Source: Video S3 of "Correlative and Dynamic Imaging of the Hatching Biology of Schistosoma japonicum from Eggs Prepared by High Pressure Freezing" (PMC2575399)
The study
The authors study how eggs of the blood fluke Schistosoma japonicum hatch. They combine video light microscopy of live eggs with electron microscopy and lectin labelling of eggs. Each mature egg has a shell, extra-embryonic envelopes beneath it (outer and inner), a space called the lacuna, and a ciliated larva, the miracidium.

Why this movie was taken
It is one of four videos recording the behaviour of live eggs and larvae. Eggs (Anhui, China origin) came from livers of infected mice, were stored 2 days in PBS at 4°C, then moved to aged distilled water. Single-panel light microscopy on an inverted microscope with a colour CCTV camera, 100× magnification, recorded in real time. No stain or fluorescent marker is described, so colours do not report a molecule. No clock or scale bar is visible in the frames supplied; the time since transfer to water is not stated.

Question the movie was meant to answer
What do the larva, the shell and the egg contents do over time after exposure to fresh water?

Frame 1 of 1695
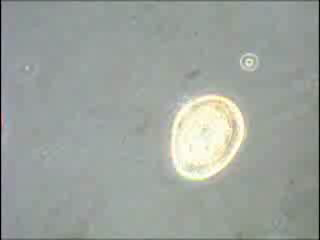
A mature *Schistosoma japonicum* egg is a sealed capsule holding one larva ready to infect a snail. Its tough, cross-linked protein shell surrounds the outer and inner envelopes, then the fluid-filled lacuna, and at the centre lies the miracidium, a ciliated swimmer with muscle and secretory glands. In host tissue the larva stays enclosed, although *S. mansoni* miracidia have been seen moving inside intact eggs there [PMC7815046], so movement alone does not mean hatching. Work on schistosome eggs shows that fresh water permits hatching: water probably enters through the porous shell, the larva becomes active, and the shell splits. How much of the force comes from osmotic swelling, larval movement or secreted enzymes is still debated. Moving these eggs from cold PBS to water lets the movie test how larva, shell and contents each contribute.

Here the egg is still closed: its refractile rim runs unbroken around the oval, and no larva or spilled contents lie clearly outside. A large granular body, most likely the miracidium, fills most of the interior. A narrow zone separates it from the shell, widest along one flank, and probably includes the envelopes and lacuna, which cannot be told apart at this resolution. Cilia are not resolved, and one frame cannot show whether the larva is moving or how far water uptake has gone.

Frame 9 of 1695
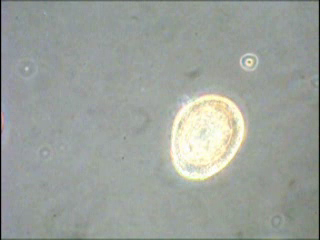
The egg stays closed and its larva makes no visible movement over these eight frames, probably less than a second. The shell keeps its outline, and the body inside neither shifts nor contracts. That is too short to call the miracidium dormant: it could be pausing between contractions, and ciliary beating would be missed at this resolution. Slow water entry could also go on without visibly stretching a stiff shell.

The finer grain now seen inside is the video compression settling, not egg contents breaking up. It does show the anatomy better, and corrects my earlier note: the zone between larva and shell runs around most of the body and is broad at one pole as well as along the flank. It looks granular, so it probably includes envelope material as well as lacunar fluid, though their boundaries remain unresolved.

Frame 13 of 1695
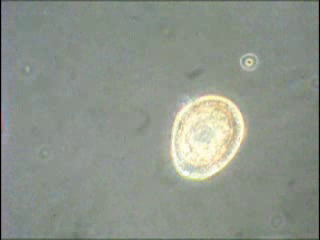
The egg is still sealed and its larva has not clearly moved. The shell's outline is unchanged, the miracidium's margin keeps its position inside it, and the fluid and envelope zone is as broad as before at the pole and flank. So in this fraction of a second no body contraction or shell swelling is large enough to see.

The one difference is inside the larva, where a paler grey, less granular patch near the middle of the body looks larger and better defined. It may be internal tissue such as the neural mass or a gland, brought into view by a slight shift of the larva along the line of sight. However, the whole image has also changed in brightness and compression detail, so I would not count this as movement. A real contraction should displace the body margin or change the surrounding space.

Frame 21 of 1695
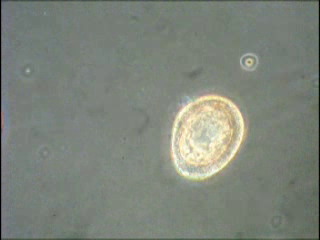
The egg remains sealed and shows no hatching step. Its shell keeps the same outline, and the granular body keeps its position and its wide gap at one pole. The miracidium has therefore made no contraction strong enough to displace its margin, and any water entering has not measurably swollen the shell.

The central pale region again looks larger and now has an irregular edge, but the whole field dimmed at the same time. Less glare from the refractile granules probably uncovers tissue that was already there, though a small internal shift cannot be excluded. The region could be neural mass or gland.

The clearer view also reveals a darker band around the granular centre, so the boundary I called the larva's margin is less certain: the band could be the larva's body wall, the inner envelope, or both seen in overlap.

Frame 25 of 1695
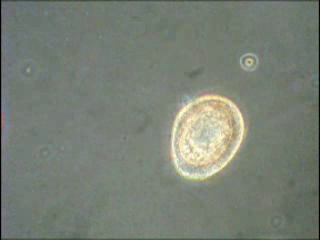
The egg and its larva did not visibly change over these four frames. The shell stays closed with the same outline, the granular body keeps its position, and the gap at the broad-spaced pole is neither squeezed nor widened, so the larva has still made no contraction or turn large enough to detect.

The pale central region keeps about the same extent and place, with only its fine texture varying. It therefore shows no sustained growth here, which favours the earlier reading that changes in image brightness and detail made existing tissue easier to see. The darker band around the granular centre also persists in the same place, so it is probably real anatomy, although body wall and inner envelope still cannot be separated. This stillness fits a larva that is quiet or between contractions, and does not rule out ciliary beating or slow water entry.

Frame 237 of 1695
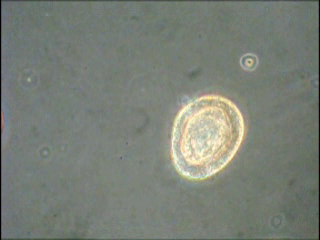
The larva is now slowly moving or changing shape inside a shell that stays closed. The granular body draws back from the narrow-gap pole and from one flank, so fluid-filled space now surrounds it more evenly. Its opposite end barely moves, which suggests shortening or tilting rather than a shift of the whole body. The change builds up gradually and persists, unlike the earlier texture flicker.

The miracidium's body-wall muscles are probably shortening or turning it, thickening it along the line of sight while lacunar fluid flows into the vacated space. A focus change is less likely because the shell rim and nearby particles look the same. The earlier stillness therefore looks like a quiet pause in a living larva, though passive settling remains possible.

The body's edge is sharper, with a doubled contour along one flank, perhaps body wall and inner envelope beginning to separate. The shell has neither swollen nor split, so any pressure or pushing so far is below what it can resist.

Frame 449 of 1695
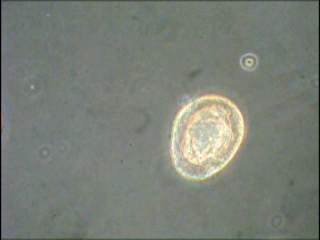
The miracidium is actively changing shape inside a still-sealed egg. Its granular body shifts and bunches over the earlier part of the interval. Near the end it draws back from one pole, leaving a curved body edge and a crescent-shaped space beneath an outer contour that stays nearly in place. A shallow notch also appears at the opposite end. Local, uneven reshaping like this points to body-wall muscle contracting and bending or rolling the larva, and makes passive settling less likely.

Because the two contours now separate, the one I treated at frame 237 as the body's edge may partly be an enclosing inner envelope. The crescent would then be lacuna, with the wider zone outside it mostly envelope material, although a fold in the larva's own body wall could look similar.

The shell neither bulges nor cracks, so these movements probably only deform the larva and displace fluid around it. Cilia remain unresolved.

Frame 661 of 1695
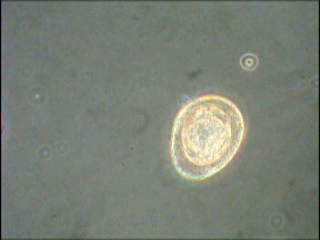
The miracidium relaxes from its bunched posture and rolls or re-extends inside a still-sealed shell. The notch at its broad-spaced end fills in first, the crescent at the opposite end becomes less distinct, and by the later part of the interval the body is a compact, evenly granular oval. Reversal of the deformation, with the larva's contents rearranging, is what alternating contraction and relaxation of body-wall muscle would produce, and one-way settling would not.

At the end, small dark pockets open inside the smooth oval contour, at one flank and diagonally opposite. The contour stays rounded while the body pulls away beneath it, which strengthens the reading of it as inner envelope, with the pockets as lacuna, though body folds remain possible.

The pale central region shrinks as the body reshapes, so its size depends partly on the larva's posture, and not only on image brightness as I argued earlier. The shell outline and the wide outer zone hardly change, so the movement is still contained, with no sign of hatching.

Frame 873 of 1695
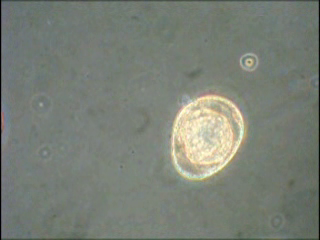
The miracidium begins to turn inside the sealed egg, and its movements now deform the layers around it as well as its own body. The oval inner contour starts in line with the egg's long axis, then swings out of line by roughly 40 degrees while its outline becomes almost round, its length falling from about 1.26 to 1.1 times its width, as the small pockets beneath it close or shift. By the end the body bulges toward one flank, narrowing the gap to the shell there while space widens at the opposite shoulder. An elongated larva turning across the egg and partly toward the line of sight would look like this. Circular and longitudinal body-wall muscles probably help by shortening and broadening the body, and the exact angle is uncertain once the outline is nearly round.

The smooth inner contour bends with the bulge, so if it is the inner envelope, it is a flexible sheet that yields to the larva. The outer zone, nearly unchanged before, now shows darker patches and a faint line close to the shell, perhaps envelope material being displaced or folded.

The shell neither bulges nor splits even where the larva comes closest, so pushing of this strength is not enough by itself to open it.

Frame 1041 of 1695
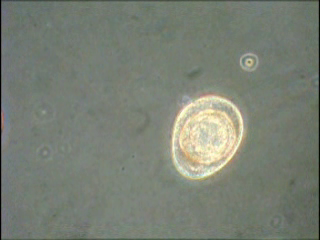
The miracidium eases out of its sideways bulge and gathers into a compact body that now lies oblique to the egg's long axis, so its turn outlasts the bulge. The irregular edge smooths first. A gap then opens along the flank where body and shell had been closest, and the smooth inner contour settles as a short oval whose long axis stays about 35-45 degrees from the egg's. The total turn is probably larger, because the contour was too nearly round midway for its direction to be followed. The larva may also be curled or partly end-on, which could explain why the pale central tissue becomes broader again. Movement is strongest before about frame 970, then drops to roughly half as the new posture is held.

The inner contour recovers its smooth form around a distinct granular core, as a flexible, somewhat elastic inner envelope would, though it could still be the body wall.

Outside it, a bright fold or clump appears along the flank, lies near the broad-spaced pole, then becomes fainter as the outer zone turns more evenly granular. This material therefore seems mobile, probably envelope matter pushed along by the larva, although a fold passing through focus could look similar. The shell stays closed and does not swell: its outline, if anything, draws in by about 1%, so any pressure building inside is not stretching it.

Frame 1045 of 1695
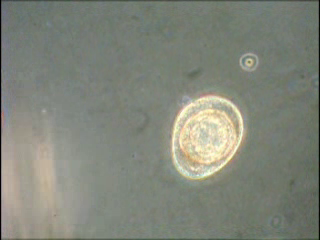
A fast-moving body, probably a free-swimming miracidium from another egg, sweeps past while this egg stays sealed. Within four frames a pale, blurred streak, longer than the egg, appears in previously clear water on the side away from the neighbouring round particle. Drifting debris would not normally cover that distance so quickly, whereas miracidia are known to swim at about two millimetres per second by beating the cilia on their epidermal plates. The body is out of focus and smeared by motion and compression, so neither cilia nor swimming direction can be read, and a disturbance of the fluid or illumination remains possible. If it is a larva, some eggs in this preparation have already hatched.

The enclosed miracidium keeps its rounded posture, and the inner contour, outer zone and shell hold their shape. The visitor therefore did not emerge from this egg, and its passage triggers no visible response here.

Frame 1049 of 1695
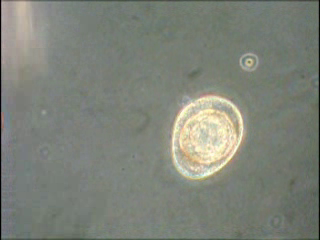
The passing body behaves like a free-swimming miracidium, travelling roughly parallel to its own streak and past the egg without touching it. It clears the water beside the egg's broad-spaced pole within two frames and, by the end, lies beyond the level of the opposite pole. That is well over one egg length. With an egg about 80-90 µm long and ordinary video rates, which I am assuming, this gives roughly a millimetre per second or more, within reach of cilia-driven swimming. Small particles along its route stay in place, so a current or general disturbance of the fluid, which I left open at frame 1045, is now less likely. Its direction can now be read too, though blur still hides its cilia and confirms neither its identity nor which egg released it.

The enclosed miracidium remains rounded beneath an unchanged inner contour, and the shell stays closed. The passage provokes no visible contraction, although this interval is too short to exclude a delayed response.

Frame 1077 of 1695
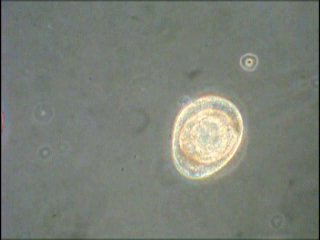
The visitor has left and the enclosed miracidium holds its oblique, compact posture, so its passage sets off no strong contraction, even with a delay of about a second at ordinary video rates. The blurred body is gone within five frames and does not return, as expected of something crossing the field under its own power. Small particles along its route stay close to where they were, so it leaves no lasting current.

Within the egg the larva is comparatively quiet, moving less than half as much as it did around frames 910-970. The dark space between inner contour and shell on the flank away from the swimmer's path, already there before the swimmer came, now looks like a sharp wedge, while the contour beside it seems slightly drawn out. The larva is probably leaning gently on its envelope there. Nothing marks this place as damaged: the rim runs across it unbroken. The shell stays closed and unswollen, and the broad-spaced pole keeps its gap.

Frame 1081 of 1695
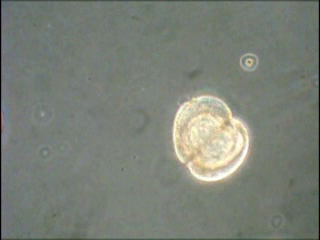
The shell splits nearly lengthwise and hatching begins. Within four frames, a small fraction of a second at ordinary video rates, a slit opens about 15 degrees from the egg's long axis, with notches where it meets the outline on opposite flanks. On one side the stiff shell keeps its old flank. On the other the contents burst out as a smooth, bright-rimmed bulge, its edge already nearly a tenth of an egg length beyond the former surface. The bulge is probably an envelope pushed out whole, because its rim is thinner and brighter than the shell's.

So fast a change suggests a stiff wall fracturing under stored load, probably osmotic pressure, with larval pushing a possible addition. Enzymatic weakening of the shell could have set the timing. The larva was comparatively quiet just beforehand, so a violent contraction did not trigger the break. One end of the slit opens near the dark shoulder gap, but that gap was there long before and is weak evidence for a pre-existing flaw.

The miracidium has not emerged, and no contents visibly spill. Its body looks two-lobed because it lies across the slit, partly behind the shell edge and partly in the bulge, still retained by at least one envelope.

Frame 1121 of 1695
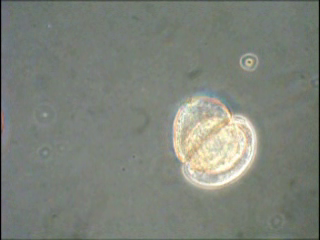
The envelope-bound contents move steadily out through the slit with the miracidium still enclosed. The sac's rim advances by about 7% of an egg length, more than half of it in the first ten frames, and most of the granular body now lies on the sac side. The shell keeps its far flank in place but draws inward at one pole, as an elastic wall might recoil once the load is released, and space widens behind the larva within it. The larva makes no strong contraction, so this looks more like release of stored pressure and continued water uptake than muscular thrusting, although gentle pushing or unresolved ciliary beating could help.

The shell's edge sharpens into a straight line across the larva, while the sac shows a smooth rim with several fine contours, probably folds in a flexible envelope or two envelope layers lying close together. Another egg recorded in this study also bulges as a smooth sac from one side of a lengthwise split. No contents visibly spill, so at least one envelope probably remains intact around the larva.

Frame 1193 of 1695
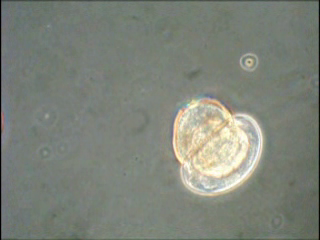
The membrane-bound sac bulging from the split shell keeps inflating, at about half its earlier average speed and a nearly steady pace, with the miracidium still inside. Its outer rim advances by about 6% of an egg length and overhangs both edges of the opening, while the larva's margin follows by less, so the clear zone between them widens modestly. The added volume is therefore probably mostly fluid: water drawn osmotically across an intact envelope by solutes released or retained in the egg, perhaps with some fluid moved out of the shell.

The rim's several contours give way to a thinner, smoother edge, as folds in a flexible envelope would when pulled taut.

The larva lies across the shell's straight edge, with part of its body still behind it. It shows gentle reshaping but no strong thrust, so muscle does not appear to be driving this phase. The envelope has not visibly ruptured.

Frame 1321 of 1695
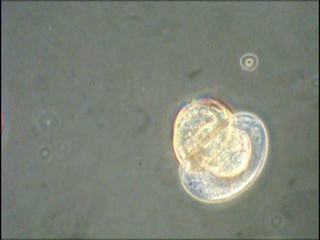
The miracidium becomes more active while its sac keeps slowly filling, still unbroken. The sac's smooth rim creeps outward throughout, whereas the larva's leading margin advances little and draws away from one corner of the opening, so the added volume is again mostly fluid, as continued osmotic uptake would give.

The larva meanwhile rolls or bends across the shell's edge. Its exposed part changes from an oval to a rounder lobe, with transient fine lines across it that could be body-wall folds or ciliated plates. Behind the edge, a curved, finger-like contour emerges and persists, probably the rear of the body folding within the shell. Muscle is now clearly reshaping the larva, but the sac's steady growth does not follow these movements, so they are probably not what inflates it.

Granular clumps in the sac fluid change position, appearing first near one end and later near the other. Body movement or unresolved ciliary beating may be stirring loose envelope material, which suggests the fluid around the larva is continuous.

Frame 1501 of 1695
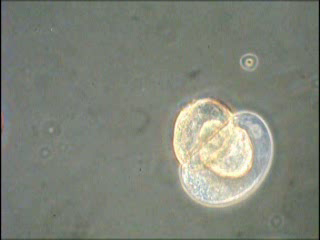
The miracidium gathers itself into a compact body and frees its sides from the shell, while its sac goes on swelling slowly without rupturing. The larva's margin retreats from one corner of the opening, and the part behind the shell edge draws in to a short rounded lobe. Its margin in the sac stays almost fixed, so this is more likely muscular shortening or rolling than forward escape. The contours on the two sides of the edge now join into one smooth oval crossing it.

Granular material occupies the space the larva leaves in the shell, and the sac rim creeps outward on its own steady course, by about 7% of an egg length, as continued osmotic water uptake would produce. A round vesicle-like body appears in the sac fluid near the other corner, small and sharply ringed at first, then larger and paler. It is possibly an envelope cell remnant or secretory globule. Similar vesicles lie in the sacs of other hatching eggs recorded in this study. It could be taking up water, but a change of depth as the sac rounds up explains the larger, paler look equally well.

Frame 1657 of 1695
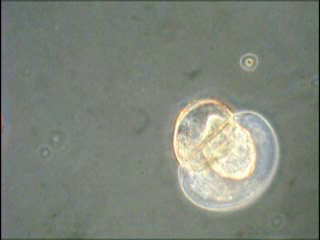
The miracidium starts to pulse, repeatedly pushing out and drawing back the lobe it still holds behind the shell edge, while its sac keeps swelling unbroken. From about frame 1565 the lobe alternates every 15-40 frames, on the order of a second at ordinary video rates, between a broad low dome and a taller, tapered tip, and at this frame it is in a tapered phase. The changes are quick and reverse, so body-wall muscle must be driving them. The end lying in the sac meanwhile lengthens obliquely, most clearly late in the interval. It cannot be told which end is the head, so the pulsing lobe could be a probing front end or a contracting rear. No swimming is visible.

The shell's interior progressively clears, leaving granules mainly near the corner of the opening away from the vesicle, while the sac's granular cloud spreads from that side toward its middle. Envelope material is therefore probably being flushed or stirred out of the shell, and the pulsing lobe could help, though dilution by incoming water would also clear it.

The sac rim advances by about 7% of an egg length on its slow, steady course, farther than the larva does, as continued osmotic uptake would produce. The vesicle becomes fainter and less sharply bounded as the far rim also softens, so it has probably moved out of focus.

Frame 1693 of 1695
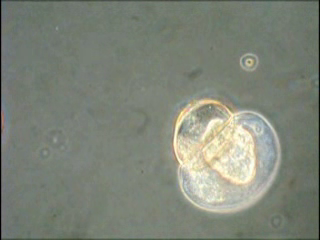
The miracidium stretches farther into the sac, and two frames before the recording ends it is still enclosed. Its margin in the sac changes little at first, then lengthens quickly late in the interval into an oblique, tapered lobe, with the side facing the sac's far rim drawn in. The part behind the shell edge goes on pulsing, flattens abruptly as the other end lengthens, and finishes as a lower, broader dome. Narrowing while lengthening fits contraction of circular body-wall muscle, although rolling may contribute. The sac rim moves out by only about 1% of an egg length, in keeping with its earlier slow creep, so the sudden stretch is muscular and not osmotic.

A small, sharply ringed vesicle becomes visible in the sac fluid late on, near where the earlier one faded and much as that one first looked, so it is probably the same vesicle back in focus, though it may be a different one.

In this egg, then, shell splitting and larval escape are separate steps: the broken shell releases a swelling, envelope-bound sac that still holds an active larva, and its rupture is not seen.

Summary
The *S. japonicum* egg encloses a ciliated miracidium, flexible envelopes and fluid in a stiff shell. Frame numbers give the timing, because no clock is shown. Over frames 1-25 the larva made no visible movement. By frame 237 it was reshaping itself, and it became more active toward frames 910-970. From about frame 650 the oval inner contour, first in line with the egg's long axis, became nearly round and then settled about 35-45 degrees out of line, so the larva turned inside the shell. The shell did not swell: its outline drew in by about 2% after frame 800. A probable free-swimming miracidium passed at frames 1045-1049 with no evident effect. The larva had quietened when the shell split nearly lengthwise between frames 1077 and 1081, so stored pressure, possibly with a weakened wall, probably caused the break. An envelope-bound sac burst out at once on one side, carrying most of the larva by frame 1121. It inflated quickly, then at a slower pace that continued to the end, probably by osmotic water entry. The larva rolled, shortened, pulsed and stretched within it, out of step with the swelling. At frame 1693 it was still enclosed and partly behind the shell edge.

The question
The movie answers the question partly. The larva alternates between quieter phases and muscular reshaping, turns before the shell breaks (about 650-1000), quietens (1000-1077), and is vigorous again afterwards (1193-1321 and 1565-1693). The shell holds its shape, then splits abruptly (1077-1081). The contents move out as an intact sac that swells by gaining mostly fluid (1121-1693), while granular material clears from the shell and spreads through the sac. Shell opening is therefore separate from larval escape. The movie does not show sac rupture, escape or ciliary beating. It cannot establish what breaks the shell: osmotic pressure, enzymes and pushing remain possible. One egg, with unknown time in water, cannot show how typical this is. In another recording of this study a different egg also split lengthwise, but its larva is described as not turning first.

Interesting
First, the larva turned and then quietened before the shell split, while the shell outline shrank slightly. Turning may place the body to press on a line of weakness, or may be incidental. Confidence is moderate for the turn and the quietening, low for the shrinkage and for any causal role. Recording many eggs from first movement to splitting, with and without larval paralysis, would show whether turning is needed and whether the slit always runs lengthwise.

Second, the sac grew steadily while the larva's movements varied, so an envelope may act as a semipermeable osmotic chamber. Confidence is moderate. Adding an impermeable solute such as sucrose just after splitting should slow or reverse swelling, while paralysing the larva should not.

Third, granular material left the shell and spread in the sac as its fluid volume grew (1501-1693), while the larva's lobe behind the shell edge pulsed. It could be envelope remnants or secretions supplying osmolytes or enzymes, or simply debris stirred by the larva. Confidence in the clearing is moderate, but low in any function. Lectin or protease-activity labelling of live eggs, with and without larval paralysis, could separate these.

